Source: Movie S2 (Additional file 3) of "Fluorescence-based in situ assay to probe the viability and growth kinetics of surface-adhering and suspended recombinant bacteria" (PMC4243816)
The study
The authors set up a two-colour fluorescence assay to follow live and dead bacteria on material surfaces over time, and try it on bare glass and on glass coated with DMOAC, a quaternary ammonium compound intended to kill bacteria on contact with their membrane.

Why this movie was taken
It tests a DMOAC-coated surface that was incubated in undiluted fetal bovine serum for 1 h before bacteria were added, to mimic protein adsorption from body fluids. The bacteria are non-fimbriated E. coli K-12 (AAEC191A, with an IPTG-inducible eGFP plasmid), in a flow chamber with M9 medium at 37°C. Green is eGFP made by the bacteria (live marker); red is propidium iodide (3 µM), a DNA stain that enters only bacteria with a permeabilised membrane (dead marker). Single panel, epifluorescence overlay of both channels. Printed clock (hours:minutes) from 00:06 to 01:57 h; frame interval not stated. Scale bar 20 µm.

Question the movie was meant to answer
What happens to the viability and growth of surface-attached E. coli on a serum-preincubated DMOAC surface over about two hours?

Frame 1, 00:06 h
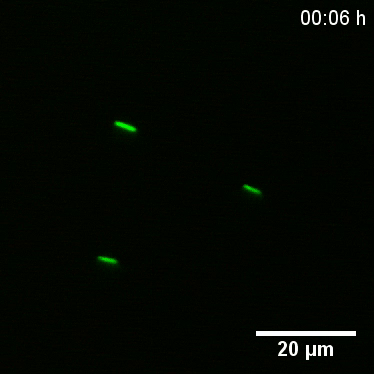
Three E. coli cells have settled on the coated glass with their membranes still intact: each is filled end to end with eGFP and none shows detectable propidium iodide. At about 4 to 4.6 µm long, with no clear constriction at this resolution, they look like growing rods at somewhat different points in the cell cycle. The unequal eGFP brightness probably reflects cell-to-cell variation in plasmid copy number or induction. Their similar tilt may come from the flow that delivered them.

The bacterium stays alive by keeping its envelope sealed, which holds in ions, metabolites and cytoplasmic eGFP and keeps propidium iodide off its DNA. DMOAC is meant to breach that barrier: its positively charged quaternary ammonium group attracts the negatively charged envelope, and its C18 chain is thought to disturb the lipids. A killed cell should therefore take up propidium iodide and may leak eGFP. This strain lacks fimbriae, so it holds on by other, less specific contacts.

Serum proteins, albumin probably the most abundant, should have adsorbed first and may separate the cells from the charged layer. The test is whether the rods now elongate and divide in warm M9, or are permeabilised. Six minutes in, intact membranes cannot yet distinguish protection from slow killing.

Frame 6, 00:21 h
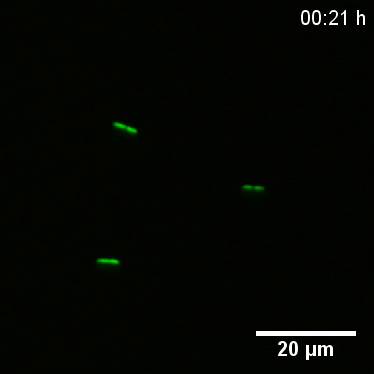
All three E. coli are growing on the serum-treated coating, and two are visibly dividing. The rods have lengthened by roughly 10 to 20%, least in the longest, to about 4.6 to 5.4 µm, so envelope synthesis continues. In the shortest cell, a midcell gap in eGFP appears by 00:12 and then sharpens; the longest follows by 00:18. There the FtsZ-guided machinery is probably drawing the envelope inward and building septal wall, displacing cytoplasmic eGFP. A gap alone cannot show whether the daughters' cytoplasms are fully separated. The shortest rod dividing first shows that length alone did not reveal cell-cycle stage.

That rod also swung by 00:12 around one nearly fixed pole, suggesting uneven adhesion, with one end held more firmly and the other free to pivot in the flow. The rod that is not yet dividing turns the same way, but only by about half as much.

No cell shows propidium iodide. The eGFP drop around 00:18 occurs in all three cells together, by about a third in the two dividing ones and less in the other, so a focus or exposure change is likelier than leakage. Continued growth favours serum shielding, though delayed killing remains possible.

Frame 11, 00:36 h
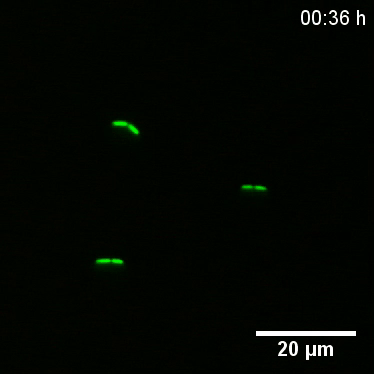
All three E. coli are still growing, and each has now reached division: the third rod forms a midcell eGFP gap from about 00:24, clear by 00:30. Since 00:21 the rods or joined pairs have lengthened by roughly 15 to 25%, which would put doubling at very roughly an hour if sustained.

The longest pair begins to bend at its division site, reaching about 25° by 00:30 and 35 to 40° by 00:36. The view of the cells is renewed only about every six minutes, so this is progressive folding and not a proven snap. A straight, rigid wall no longer spans the two halves, so septation is probably complete or nearly so, with amidases splitting the septal peptidoglycan. Its outer poles moved apart less than its contour lengthened, so growth between attached ends may have buckled this hinge; flow could also have helped. All the daughters remain in end-to-end contact.

eGFP recovered in all three by 00:24, supporting the focus or exposure explanation. With propidium iodide still undetectable, the coating is not visibly killing these cells or stopping their growth, consistent with serum masking.

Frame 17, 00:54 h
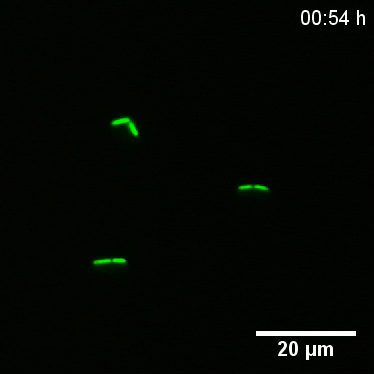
All six daughter cells keep elongating on the serum-treated coating. Each pair gains roughly 15 to 23% in length, to about 6.3 to 7.2 µm. The two straighter pairs imply a doubling time of about 60 to 70 minutes, in line with the earlier rate of very roughly an hour; the bent pair seems slower, but its fold makes its contour harder to follow. No daughter shows a clear new septum, so all appear to be growing between divisions.

The bent pair folds steadily, from about 40° to around 70°, while its outer poles stay almost exactly as far apart. This strengthens the buckling explanation: the old poles are probably anchored, so new wall pushes the freer junction sideways. In the other two pairs, growth mostly drives the outer poles apart, with only slight bending, so their poles probably slip or adhere less firmly. Sisters remain touching, perhaps linked by residual envelope or simply held in place.

eGFP stays strong, so its synthesis probably offsets dilution by growth. Propidium iodide remains undetectable nearly an hour in, making slow contact killing less likely.

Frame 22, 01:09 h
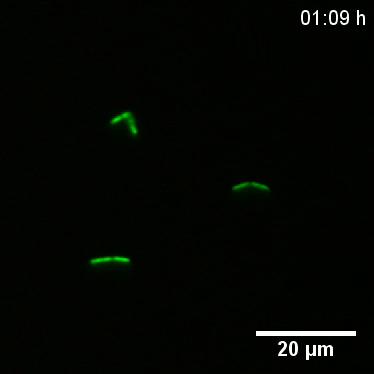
All six daughters are still building new envelope, and some may be entering a second round of division. The two straighter pairs are roughly 20 to 25% longer, and all three pairs now measure about 8 to 9 µm. The daughters are therefore nearing the length at which their mothers divided. Faint midcell dips in eGFP, possibly new septa, appear in each arm of the bent pair, in the left sister of the nearly straight pair and in the right sister of the pair to the right, though softer focus leaves them unproven.

The bent pair folds to about a right angle while its outer poles stay in place. The pair to its right now arches too, by about 35°, even as its outer poles separate, so its adhesion probably resists growth only partly. The third pair remains nearly straight.

Growth in this interval fits a doubling time of about 50 to 70 minutes, close to the earlier rate allowing for blur. eGFP dims in all three pairs at 01:09, most in two, without detectable propidium iodide, so defocus or exposure is likelier than leakage. Continued growth still favours serum masking of DMOAC.

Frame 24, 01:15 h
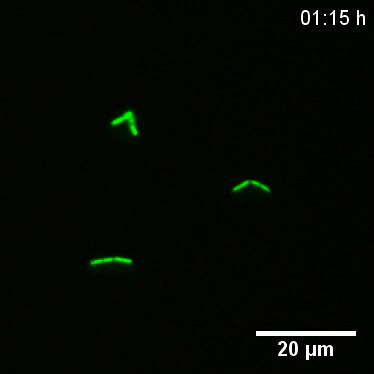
At least four of the six daughters are now entering a second division on the serum-treated coating. Both arms of the bent pair have a distinct midcell eGFP narrowing, which confirms the faint dips at 01:09. The left sister in the nearly straight pair and the right sister in the arching pair each deepen a midcell gap, while their own sisters have not clearly done so, showing that sisters can drift out of step within one generation. The bent pair's mother showed its gap around 00:18, so septum-to-septum time is roughly 55 minutes, in line with doubling in about an hour.

The arching pair bends further, from about 35° to 55°, while its outer poles separate by only about 0.2 µm. Its poles seem firmly held over this short interval, so growth probably buckles the junction. The view of the cells is unchanged between 01:09 and 01:12, so this apparent jump need not be a growth burst.

eGFP recovers in all three pairs without detectable propidium iodide, arguing against leakage. These cells have thus sustained growth into a second cycle, consistent with serum masking DMOAC.

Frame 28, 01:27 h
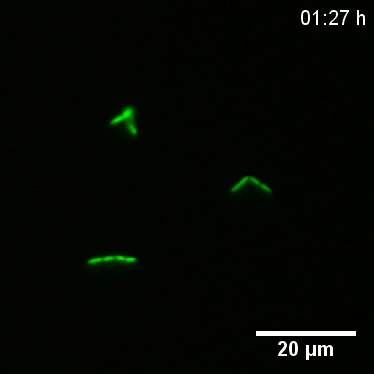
All six second-generation E. coli are still growing on the serum-treated coating, and at least five are now dividing. The lagging right sister in the nearly straight pair shows its own midcell eGFP gap by 01:21, within about six minutes of its sister, leaving a zigzag chain of four segments. The right sister of the arching pair has a gap just as deep and starts to bend there, while its left sister shows no lasting one.

The two measurable pairs lengthen by about 14 to 17%, to nearly 10 µm, supporting a doubling time near an hour. The arching pair folds from about 55° to 70° while its outer poles separate by roughly 0.5 µm, so their attachment slips as well as resists. The bent pair's outer poles stay fixed as its apex moves outward, broadens and blurs. Its inner daughters are probably crowding, overlapping or tilting off the glass.

The bent and arching pairs lose about a fifth of their eGFP signal at 01:21, and most of it returns by 01:27, although the arching pair's peak brightness stays low. This is too fast and reversible for dilution; defocus is likelier than leakage, because propidium iodide remains undetectable.

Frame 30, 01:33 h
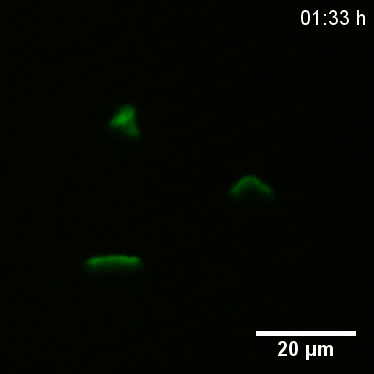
The six second-generation E. coli probably went on growing on the serum-treated coating, but this interval adds little firm evidence. The chain in the nearly straight pair reaches about 11 µm by 01:33, from just under 10 µm. Doubling in about an hour predicts only about 7% growth in six minutes, to roughly 10.5 µm, so blur probably supplies the rest. The 01:30 image repeats the 01:27 view, so it cannot show a pause in growth.

All three groups lose peak eGFP brightness together at 01:33, by about half, while their summed eGFP falls only by about 15 to 25% and their outlines spread. Light that is mostly spread out and not lost fits defocus better than simultaneous envelope failure. The septal gaps fade for the same reason. They should not be read as division reversing, because constriction normally proceeds to separation. The bent pair still folds back on itself and the arching pair keeps its bend, so their attachments seem to hold.

Propidium iodide remains undetectable, though defocus would also hide a weak signal. Serum masking still fits, and a sharper view is needed to confirm intact membranes and completed divisions.

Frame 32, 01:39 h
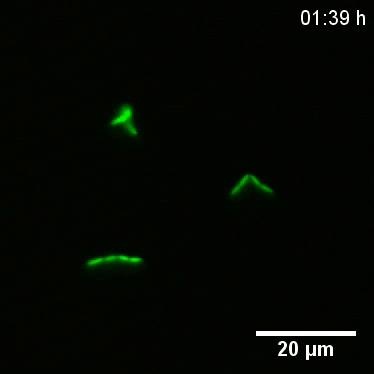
At least five of the six second-generation E. coli are still dividing on the serum-treated coating. The right sister of the arching pair has bent clearly at its midcell gap, so its halves can now hinge there. Its left sister stays straight with at most a faint midcell dip, again showing sisters out of step. The nearly straight pair is again a chain of four segments, now slightly bowed at its joints. At about 11 µm, it is still growing at a rate close to a 60 to 65 minute doubling time.

In the bent pair, the outer cells are sharper while the apex stays blurred and its overlap with the left arm is brightest. This favours inner daughters stacking or tilting off the glass as growth squeezes them between anchored poles.

eGFP recovers in every group by 01:39, supporting the defocus explanation. Propidium iodide remains undetectable in this sharper view, strengthening the case for intact membranes and serum masking of DMOAC.

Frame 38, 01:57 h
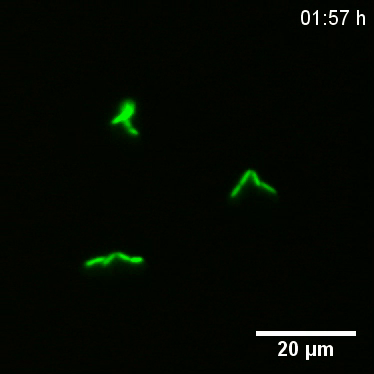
The E. coli keep growing on the serum-treated coating, and at least one second-round division now reaches physical separation. In the four-segment chain, a small sideways step at the first joint by 01:51 becomes a clear overlap at 01:57, as an inner cell's pole slips beside its neighbour's. A shared septum would prevent this, so growth pressure probably pushed apart two finished poles.

The arching pair's contour lengthens by about 15%, to nearly 13 µm, and its right sister's hinge sharpens. The left sister, now about 6 µm, at last forms its own midcell eGFP gap, faint early in this interval and clear by 01:51 to 01:57. It is therefore dividing too, roughly half an hour behind its sister. The bent pair's outer poles stay fixed while its bright, blurred apex moves outward, consistent with continued crowding.

The length of the two measurable lineages has risen a little over threefold since 00:06, averaging about 60 to 70 minutes per doubling. The last 18 minutes look slower, but overlap or tilt could hide some growth. With eGFP strong and propidium iodide undetectable to the end, these cells remained viable. In the study's companion movie of DMOAC, whose title mentions no serum, most attached cells take up propidium iodide within about 15 minutes, so serum masking fits well; serum-treated bare glass would be needed to measure any remaining harm.

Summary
E. coli on this surface lives by keeping its envelope sealed while inserting new wall, which retains eGFP and excludes propidium iodide. At 00:06 three intact rods sit on the serum-treated DMOAC. All three elongate; eGFP gaps mark midcell septa between 00:12 and 00:30, giving six daughters. These grow, and second septa appear faintly at 01:09 and clearly from 01:15. Five of the six are dividing by 01:21 to 01:27, and the last forms its gap between 01:39 and 01:57. By 01:57 poles slide past each other in the four-segment chain, indicating at least one completed second-round separation.

Growing cells stay attached, so elongation becomes movement. One pair folds between nearly fixed outer poles and its inner cells appear to stack or tilt off the glass. The other two pairs partly slip outward. Measurable contour length rises a little over threefold in 111 minutes, averaging about 60 to 70 minutes per doubling. The shared eGFP loss at 01:33 reverses, fitting defocus. The view of the cells is renewed only about every six minutes, which limits how finely events can be timed.

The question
The attached cells stay viable and multiply. All three founders divide by 00:36, and all six daughters begin a second division by 01:57. eGFP remains strong and propidium iodide is undetectable in the sharper views through 01:57; the blurred 01:33 view is weaker evidence.

The companion DMOAC movie, whose title mentions no serum, shows the opposite fate: about three quarters of roughly 26 attached cells are propidium iodide-positive by 00:15, and nearly all by 00:36. That shows the dye reports death in this assay and that this coating can kill within minutes. Serum masking of DMOAC is therefore well supported, but not proven. Three founders cannot give a survival rate, a very weak propidium iodide signal could be lost in this movie's dark background, and serum-treated bare glass is needed to measure any slowing of growth.

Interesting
1. The outer, older poles of one pair barely move from 00:36 to 01:57 while its junction folds; the arching pair's poles slip apart. In other E. coli, adhesion is stronger at the old pole, so sisters elongate toward each other and buckle (PMC5856753). That fits here, although this strain lacks fimbriae and the protein layer may also be patchy. The anchoring is clear; its cause is uncertain. Tracking many lineages by TIRF, with fluorescent albumin on the surface, would test both.

2. All three lineages buckle toward the same side. Flow may push the freer junctions downstream, but three could agree by chance, so confidence is low. Reversing or stopping the flow would test this.

3. The arching pair's left sister divides roughly half an hour after its sister: the right one has a clear midcell gap by 01:15 to 01:21, the left one only by 01:51 to 01:57, at about 6 µm. This could be normal variability, mild envelope stress or SOS-delayed division. The asynchrony is fairly secure, the cause unknown. FtsZ, membrane and SOS reporters, compared on bare glass, could distinguish these.

